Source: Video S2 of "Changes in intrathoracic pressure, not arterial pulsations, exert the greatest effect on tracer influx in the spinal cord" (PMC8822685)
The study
In anaesthetised male Sprague Dawley rats, the authors separately alter breathing mode, blood pressure and heart rate, and follow fluorescent tracers injected into the CSF, in the spinal subarachnoid space and in the cord.

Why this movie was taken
It shows a live rat on mechanical (positive pressure) ventilation; Video S1 is the spontaneously breathing counterpart. Muscle was dissected to expose the bone from occiput to T2, with the C1 to T2 bony elements kept intact. Indocyanine green (ICG, 10 µl of 5 mg/ml, 33 nl/s) was infused into the cisterna magna through a needle. Left panel (labelled NIFR in the last frame): near-infrared fluorescence, bright where ICG is. Right panel (WHITE LIGHT): the same operative field, recorded simultaneously, used to identify the injection site and spinal levels. Recordings ran 20 min from the start of injection; playback speed, the time span of this clip and scale are not given.

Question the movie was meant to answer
Where and how does CSF tracer distribute along the cervicothoracic spine over time under mechanical ventilation?

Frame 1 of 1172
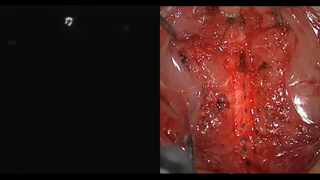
The system is the CSF space around the brainstem and cervicothoracic cord of a living rat. The cisterna magna, beneath the occiput, opens directly into the spinal subarachnoid space, where CSF lies between arachnoid and pia and surrounds the cord, nerve roots and surface vessels. In other work, arterial pulsation and breathing rock this fluid back and forth, and the resulting mixing, together with any net flow, carries solutes along the spine. Spontaneous inspiration lowers intrathoracic pressure and draws venous blood toward the chest. Positive pressure inflation raises it instead, hindering venous return and probably altering epidural venous volume and the pressure driving CSF. The experiment asks how far, and by what route, ICG travels under this regime. Near-infrared light partly penetrates tissue, so the tracer can be followed through intact C1 to T2 bone.

At present the spinal CSF contains no detectable tracer. ICG signal is confined to a small, ring-like spot at the occipital end, near the expected cisternal injection site, while the exposed vertebral column running caudally from it is dark. The spot probably marks dye at the needle or its entry point, so it does not by itself show that ICG has entered the cisterna. Faint lateral specks lie off the midline and do not trace a CSF pathway.

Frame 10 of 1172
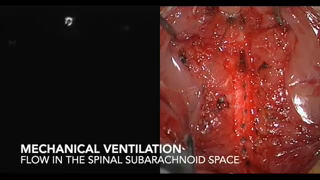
The CSF tracer has not visibly moved: ICG is still confined to the small ring-like spot at the occipital end, with the same shape and size, and the cervicothoracic subarachnoid space caudal to it remains dark. The only change is the title, which confirms the ventilation mode and names the spinal subarachnoid space as the compartment being followed.

The steady spot fits dye held at the needle or its entry point better than a bolus already mixing in the cisterna, which should blur and widen as CSF pulsation disperses it. Either the infusion has not begun, or too little ICG has entered to show through the overlying tissue; with such a short, untimed interval, these cannot be separated. The dark spine is therefore a baseline against which later filling can be judged, and says nothing yet about whether positive pressure ventilation slows spinal transport.

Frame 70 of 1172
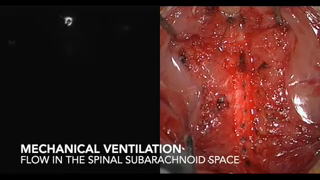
ICG is probably beginning to enter the CSF. A very faint, diffuse glow has built up just caudal to the bright spot, near the midline at about the craniocervical junction, where there was no signal before. It strengthens gradually from about the middle of the interval rather than flickering, so it is probably real, though it is barely above background.

The glow is separated from the spot by a dimmer gap, as expected if the spot is dye at the needle or its entry point while the haze is tracer deeper down, blurred by overlying tissue and bone. At 33 nl/s the 10 µl would take about five minutes to deliver, so a slow, dim onset is expected as arriving dye is diluted in cisternal CSF. The spot keeps its ring shape but sends out a short, thin thread away from the spine by the end. A little ICG may therefore also be escaping at the entry point, although dye tracking back would not readily explain a separate patch over the cord. The spine further caudally remains dark, so transport along the cord is not yet visible.

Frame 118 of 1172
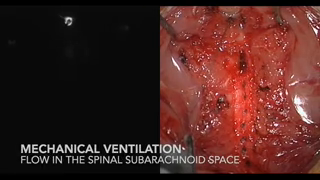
ICG is still accumulating slowly at the craniocervical junction. The diffuse haze caudal to the needle spot becomes broader and stronger, and a fainter second column of haze appears across the midline from the first, though both remain close to background. Their persistence in the same place favours tracer in CSF over flicker, and fits slow infusion into a cistern where arriving dye is diluted and blurred by overlying bone and tissue. The thin thread leaving the needle spot also grows a little brighter. Some dye is probably spreading locally at the entry point, so not all of the infused dose need be reaching the cistern.

The operator briefly swabs the exposed field, clearing some surface blood and fluid and shifting a dark tissue fragment beside the column. No ICG signal appears along the swabbed cervicothoracic column afterward. Haemoglobin absorbs weakly in the near infrared, so a thin blood film is unlikely to have hidden a strong spinal signal. Tracer in the caudal subarachnoid space is therefore probably still below detection, with no visible front yet from which to judge transport under positive pressure ventilation.

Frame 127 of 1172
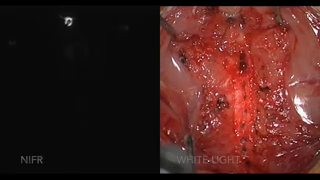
The ICG distribution has not visibly advanced. The dim haze near the craniocervical junction persists as a stronger column on one side of the midline and a fainter one on the other, with no gain beyond its small frame-to-frame variation. The needle-site spot and the thin thread leaving it also keep their shape, and the cervicothoracic subarachnoid space is still dark; a barely perceptible, blocky change along it is at the level of video compression and is not evidence of tracer arrival.

A pause over so short an interval fits slow infusion being diluted in cisternal CSF. It does not show that CSF is still: pulsation could be rocking the fluid back and forth without carrying enough dye caudally to be detected through bone. The undisturbed operative field makes obstruction of the view by the operator an unlikely explanation for the dark spine.

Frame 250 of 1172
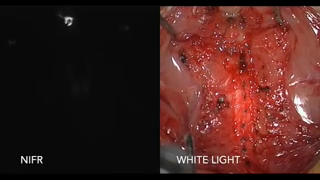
ICG is probably now spreading caudally through the upper cervical subarachnoid space. The haze near the craniocervical junction fades while two thin, faint tracks lengthen along the column; their strongest part then settles further down as two dim patches either side of the midline, at about the start of the brightly exposed vertebral column. This stepwise, one-way sequence favours real transport over flicker, although the signal is still barely above background. The plateau noted earlier was therefore only a pause in what could be detected.

The paired pattern fits tracer in CSF on both sides of the cord, but thicker midline bone or blood could also mask a continuous sheet. The haze's fading at its original level is less expected if infusion is still feeding the cistern; dilution, uneven overlying tissue or compression of such a weak signal could contribute. At the needle, the thread of dye lengthens, brightens and forks, so ICG is probably also leaking into surface fluid or along tissue planes, and the dose entering CSF may be reduced. The lower cervical and thoracic spine remains dark. Without a time scale, the speed of spread cannot be judged.

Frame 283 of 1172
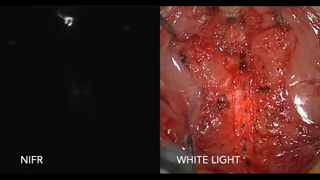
ICG is holding in the upper cervical subarachnoid space and building up slightly. The two dim patches either side of the midline stay at the same level throughout and become a little more distinct, with the darker strip between them preserved. This persistence makes compression or flicker a less likely source and supports tracer in CSF beside the cord, although midline bone such as a spinous process could equally shade a continuous layer.

Because the patches now brighten in place rather than travel, they may mark where overlying bone and tissue are thin enough to let near-infrared light out. At the very end a trace of haze appears just caudal to them, in the same instant that the forked dye streak at the needle brightens. So abrupt a change in both places probably reflects a short gap in the recording rather than sudden flow, and the haze is too faint to count as advance yet. The growing needle streak shows that dye is still spreading outside the CSF path. The lower cervical and thoracic column remains dark, so any caudal transport there is still below detection.

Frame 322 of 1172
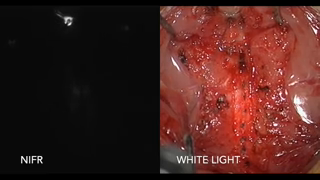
ICG is probably beginning to fill the cervical subarachnoid space lengthwise, though only just above detection. The two patches beside the midline keep their level. Late in the interval a faint haze reaches a short way caudally from them along the column, with a weaker trace on the rostral side. This gives some support to the caudal trace I had set aside as too faint, but part of it could still be compression of a very weak signal.

Haze on both sides of fixed patches fits a continuous, dilute layer of tracer showing best where overlying bone and tissue let most light out, rather than a compact bolus moving down the cord. CSF pulsation would be expected to smear tracer this way, and continued infusion could raise the whole layer, but neither is directly visible here. The lower cervical and thoracic spine remains dark, so there is still no sharp front to track.

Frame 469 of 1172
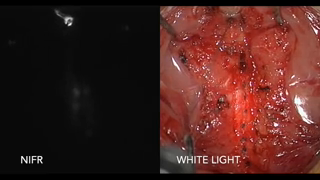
ICG is now clearly filling the cervical subarachnoid space and extending caudally. The paired patches beside the midline brighten steadily, a second patch appears just caudal to the one on the brighter side, and a fainter streak on the opposite side lengthens down the column to a dim end spot. These gains persist and build, so the compression doubt I raised about the earlier caudal haze now looks unlikely.

The signal brightens in place while its caudal edge creeps onward, as expected if continuing supply and pulsatile mixing spread a dilute layer along the cord. Net caudal flow could contribute, and the frames cannot separate these. The beaded pattern probably reflects gaps between laminae transmitting more light than bone, though tracer pooling near nerve roots is possible. Side-to-side differences could likewise be optical or real. A weak trace toward the occiput suggests continuity with the cisterna. The most caudal column remains dark, so the tracer has no detectable thoracic reach yet.

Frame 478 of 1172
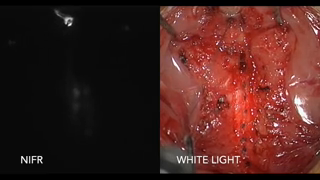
The cervical subarachnoid space holds its ICG with no measurable further spread. The patches beside the midline, the fainter streak opposite and its dim caudal end spot keep their positions, and small brightness differences between them are no larger than frame-to-frame variation. The weak trace toward the occiput also persists, modestly supporting a continuous CSF path from the cisterna, while the most caudal column stays dark.

The whole fluorescence view briefly jumps caudally and returns. The needle spot and lateral specks shift with the tracer, while the white-light anatomy moves far less and in the opposite direction, so this is image displacement rather than a ventilator breath or CSF pulse. Over so short an interval, the steady pattern fits slow net dispersal. It cannot show that CSF is still, because oscillation could continue within an already blurred, dilute layer without changing its mean distribution.

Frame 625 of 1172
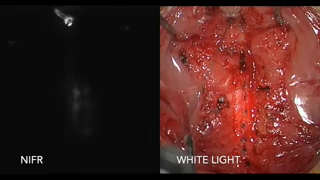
ICG is filling in along the cervical subarachnoid space more than advancing down it. The two patches on the brighter side of the midline are now joined more evenly and their tail reaches further caudally, toward the level already marked by the opposite streak; that streak and its dim end spot also become more distinct. These gains are gradual but add up to roughly a third more cervical signal, while the outer caudal edge stays at the same level.

The joining of the patches modestly supports a continuous CSF layer seen unevenly through bone, as fluid oscillation and mixing would even out tracer within the stretch already reached. A dark midline gap persists, so separate lateral pathways remain possible. The exposed column continues caudal to the end spot, yet shows no clear ICG. Caudal tracer is therefore probably scarce, although thicker bone or tissue there could still hide a dilute layer. The slow edge fits weak net caudal transport under positive pressure ventilation, but without the spontaneously breathing comparison it cannot be attributed to the ventilation mode.

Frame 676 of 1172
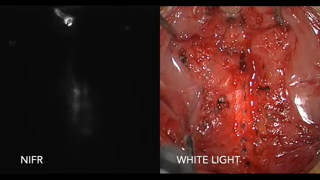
ICG becomes easier to follow between the cisterna and the already filled cervical subarachnoid space, while its caudal edge is unchanged. A thin, faint streak leads rostrally from the brighter paramedian patch toward the occiput, which adds support for a continuous CSF path, although a dim stretch still separates it from the needle spot. Signal emerging rostral to an established patch need not mean rostral flow.

Most of the gain arrives in one abrupt step at mid-interval, when the whole cervical signal rises by about a fifth. In the same instant the fluid in the groove beside the midline changes from a broken to a more continuous wet surface. CSF tracer could hardly rise along the whole cervical stretch at once, so the step probably marks a short gap in the recording, or better light transmission through freshly wetted tissue. The lateral specks do not brighten, which argues against a simple change of camera gain. The step is therefore poor evidence for the rate of transport.

The two sides remain separated by a dark midline strip and the bright caudal edge stays at the same level. Net caudal spread remains slow at this detection limit.

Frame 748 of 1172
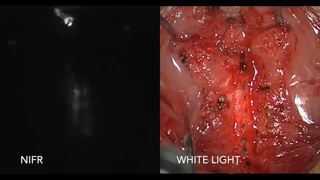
ICG in the cervical subarachnoid space is close to a plateau, with no clear caudal advance. The paired paramedian signals, the dark strip between them, the faint rostral streak and the dim caudal end all keep their levels. Any slight evening-out along the brighter side is too small to separate from frame-to-frame variation.

A stable profile does not mean still CSF: pulsation can keep exchanging fluid along an already smoothed tracer gradient while its mean shape barely changes. Tracer entering from the cistern could also be roughly balanced by dilution, caudal dispersal below detection, or loss into cord tissue and outflow routes, none of which is resolved here. Earlier notes leaned on continuing infusion, but if this clip spans most of the 20-minute recording, the roughly five-minute infusion would already be over, leaving redistribution of delivered dye.

Surface fluid continues to collect slowly in the groove beside the midline without a matching change in ICG, so it has probably not altered the view much.

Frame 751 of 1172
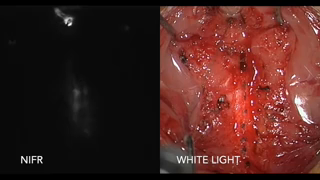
The ICG distribution did not visibly change over these three frames. Tracer remains in the paired paramedian signals of the cervical subarachnoid space, with the dim midline strip between them, the weak streak toward the occiput and the same faint caudal limit. The patches look slightly softer and dimmer, but so small a change across the whole signal in so few frames is within frame-to-frame variation of a compressed, weak image, and does not indicate tracer washout.

The exposed tissue and surface fluid are also essentially still, so nothing new is altering the view through the bone. The interval is too short to test the plateau described earlier: slow net dispersal would not show on this scale, and any ventilator- or heart-driven oscillation of CSF could continue within the smooth, dilute layer without shifting its outline.

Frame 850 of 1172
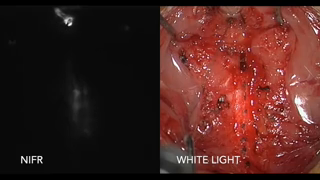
The cervical subarachnoid space is close to its ICG plateau, now over a longer stretch of recording, but the tracer profile is slowly evening out. The brightest upper patch dims slightly, while the lower part of the same streak, the fainter opposite streak and the caudal end spot each gain a little. The streak toward the occiput does not strengthen, the midline strip stays dark and the bright caudal edge does not move.

Loss at the peak with gain further down fits back-and-forth CSF mixing that evens out tracer within the stretch already reached, with weak net caudal delivery. Each change is only slightly larger than frame-to-frame variation, so the balance between supply, mixing and loss stays unresolved. There is no fall along the whole cervical signal, so no evidence of washout from the cervical CSF.

Fluid in the groove beside the midline shifts slightly, breaking up its wet surface over the same period in which the upper patch dims. A changing surface film could therefore explain part of that local dimming, though it would not readily raise the signal further down. Fixed bone could still hide dilute tracer further caudally.

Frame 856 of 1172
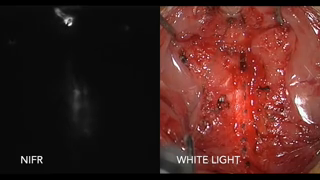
The cervical ICG distribution did not visibly change over these six frames. Tracer keeps its paired paramedian signals, the dark midline strip between them, the faint streak toward the occiput and the same dim caudal limit. Small differences in brightness are no larger than the variation between neighbouring frames.

Both views slip slightly for a moment and return, by different amounts, so this is more likely image displacement than a breath; otherwise the exposed muscle, bone and surface fluid are still. That does not mean the ventilator is failing to move CSF. If the clip condenses most of the 20-minute recording, each frame would stand for about a second, while ventilated rats in a companion study took about 50 breaths and 330 heartbeats a minute (PMC8547081), so roughly one breath and several beats. Any oscillation would then be undersampled, leaving only slow net redistribution to be seen, and this interval is too short to show it.

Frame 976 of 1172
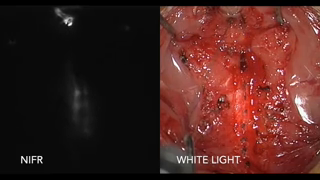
The cervical subarachnoid space gains ICG along the whole stretch it already fills, by nearly a fifth overall. The paramedian signals become more distinct: the fainter side now reads as a more continuous streak parallel to the brighter one, the rostral streak toward the occiput strengthens, and the caudal end brightens too. The outer bright edge stays at the same level, but the brighter streak now reaches almost as far caudally as its partner. A very faint midline trace also continues beyond that edge down the exposed column. It is close to the compression limit, yet stays on the column and is absent to the side, so it is probably dilute tracer.

Mixing of CSF beside the cord would even out tracer this way, but the rise along the whole length also needs net delivery from the cistern. The plateau is therefore not a true steady state. The dark strip persists along the exposed midline, so shading by spinous processes and two lateral CSF pathways both remain possible.

Blood-tinged fluid pools further at the rostral end of the groove beside the midline. It lies mostly lateral to the tracer, and the nearby streak does not dim, so it probably masks little ICG.

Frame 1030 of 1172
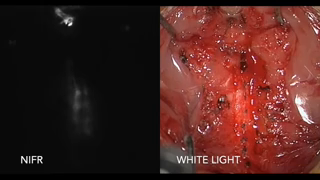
The cervical subarachnoid space keeps its ICG within the same bright length of cord, with at most a slight further evening-out. The rostral streak toward the occiput narrows into a finer line that meets the brighter paramedian signal. The brighter side looks a little less peaked relative to its dimmer partner, though that difference is close to frame-to-frame variation. The bright caudal edge has not moved, but the very faint midline trace beyond it becomes a little easier to see down the exposed column.

Light from deep dye is blurred by bone, so a line this fine could mean tracer near the surface or seen through a narrow gap, perhaps beside a lamina or along a dorsal vessel or root. It sharpens abruptly, however, so a refresh of the compressed image probably contributes. It supports a path between cistern and cord but does not show flow direction. The caudal trace sharpens at the same moment, so its strength is uncertain although its place along the column is consistent.

Blood-tinged fluid spreads a little more beside the rostral midline, on the side opposite the streak, so it is unlikely to have produced the line. Weak caudal delivery remains the simplest reading. At the needle, a short stub of dye now projects beside the older streak.

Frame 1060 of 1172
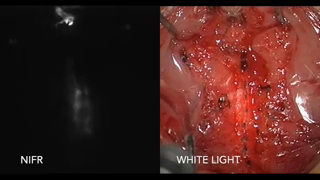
The cervical subarachnoid space still gains ICG modestly along its whole length, with the paired paramedian signals, dark midline strip and bright caudal edge all holding position. Most of the gain arrives in one brief step, in the same instant that the dye at the needle changes shape, so it probably spans a short gap in the recording rather than a surge of CSF. Slow mixing within the filled stretch with weak net caudal delivery remains the simplest reading. The fine rostral line persists but looks slightly softer by the end, when both views are briefly displaced, so its sharpness is poor evidence that the tracer there is superficial.

At the occipital end, the stub beside the established streak becomes a thin side branch, which then grows more distinct and begins to curve at its tip. ICG is probably spreading locally along the needle track, in surface fluid or between tissue planes; a small vessel is also possible. If this is reflux, some of the infused dose never reached spinal CSF, which would weaken any inference from the limited caudal reach. The pooled blood-tinged fluid beside the midline is essentially stable and does not explain the pattern.

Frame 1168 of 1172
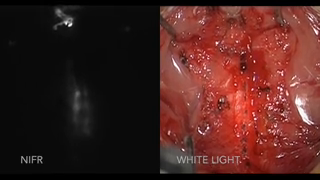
The cervical subarachnoid space is still slowly gaining ICG, by several percent over this interval, so it has approached a plateau without reaching one. The lower part of the brighter streak and the caudal end of its partner gain most steadily, while the bright caudal edge, the dim strip between the sides and the faint streak toward the occiput persist. A very faint midline trace continues down the exposed column beyond that edge. Tracer from the cistern has therefore reached the cervical CSF and keeps building up there, with probably only dilute tracer further down. This fits mixing with weak net caudal transport, though bone could hide more, and the ventilation effect needs Video S1 for comparison.

At the injection site, the side branch lengthens and thickens, and its hooked tip swells into a small blob. Its persistence and growth make a passing reflection less likely and favour ICG spreading locally, probably in surface fluid or along tissue planes, although a vessel remains possible. Reflux could have reduced the dose reaching the CSF, but the amount cannot be judged here. Pooled blood-tinged fluid beside the midline changes little, with no matching change in the spinal tracer.

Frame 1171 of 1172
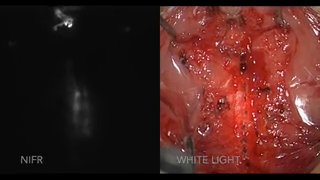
The cervical ICG distribution did not visibly change over these last three frames. Tracer keeps its paired paramedian signals, the dim midline strip, the faint rostral streak and the same bright caudal edge, and the hooked side branch at the injection site neither lengthens nor fades. Both views slip together very slightly, which shifts the signal without changing its pattern.

The clip therefore ends on a slowly changing gradient in the cervical CSF, with no washout and no late caudal surge, only a very faint trace along the column beyond the bright edge. So short an interval cannot show whether that gradient is truly steady, and ventilator- or heart-driven oscillation could continue within it unseen. Weak net caudal transport remains the simplest reading, but dye lost near the needle and dilute tracer hidden by bone could both make the reach look shorter than it is.

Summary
CSF in the cisterna magna is continuous with the spinal subarachnoid space, so infused ICG can be carried along the cord by flow and by mixing. Other work links that mixing to arterial and respiratory pulsations, which this clip does not resolve. With no clock, times are frame numbers, and abrupt steps (about 282, 656 and 1033) suggest gaps in the recording. At frame 1, ICG appears only at the injection site. A faint haze near the craniocervical junction (from about 35, two-sided by 118) probably marks its entry into CSF; it fades as two dim patches appear beside the cervical midline (about 200-250). The main caudal extension comes between about 322 and 469, but only about 40% of the final cervical signal is present by then. Afterwards the bright caudal edge barely moves while the paramedian streaks strengthen and join, with a pause between about 660 and 850, and a faint streak leads toward the occiput. From about 660, and more clearly after 900, a very faint midline trace continues further caudally. Slow accumulation and mixing with weak net caudal transport fit best. Dye also spreads from the injection site throughout: a thread by 70, a forked streak by 250, and a hooked branch by 1061.

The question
The movie answers this partly. Under mechanical ventilation, ICG distributes as two uneven streaks beside the cervical midline, with a faint connection toward the cistern (250, 625, 856, 1171). It extends caudally early, then mainly intensifies within the same length of column; further down there is only a trace, about a twentieth as bright as the cervical signal. The exact vertebral level of the limit cannot be read because no levels are marked. In Video S1 the spontaneously breathing rat shows a separate caudal patch from about frame 550, ending about half as bright as its cervical signal. That fits a further caudal reach with spontaneous breathing, but it is one rat each, with unmatched exposure, clip timing and needle leakage. A later group study using similar methods found no effect of breathing mode on spinal ICG in rats with an open subarachnoid space, at a tidal volume of about 7 ml/kg (PMC13403395), so this pair alone cannot settle the matter. Flow, pulsatile mixing and continuing supply are not separated, and speed cannot be calculated.

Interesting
1. ICG forms paired, unequal streaks with a dark midline (250-1171), and Video S1 also ends with a pair. CSF may favour dorsolateral paths or nerve root regions, or spinous processes may shade a continuous layer. The pattern is certain, its cause is not. Imaging after laminectomy, or sectioning the frozen spine, would distinguish these.

2. The cervical signal more than doubles while its bright caudal edge stays nearly fixed (469-1171), with only a trace beyond. Mixing may outpace net transport, or tracer may be lost to cord and outflow routes; thicker bone could also create the edge. I am fairly sure of the edge and less sure of the trace, which is near the compression limit. ICG measured in cord, CSF and nodes by level, with a bone transmission control, would test this.

3. Dye spreads from the injection site as a thread (by 70), a forked streak (by 250), then a second, hooked branch (1033-1171). Leakage along the needle into surface fluid is most likely: in Video S1 a swab at the needle picks up fluorescent dye, and the streak there drops sharply. A draining vessel remains possible here. I am sure of the spread, fairly sure of the route. Sealing the needle, measuring surface dye and sampling blood would test it.

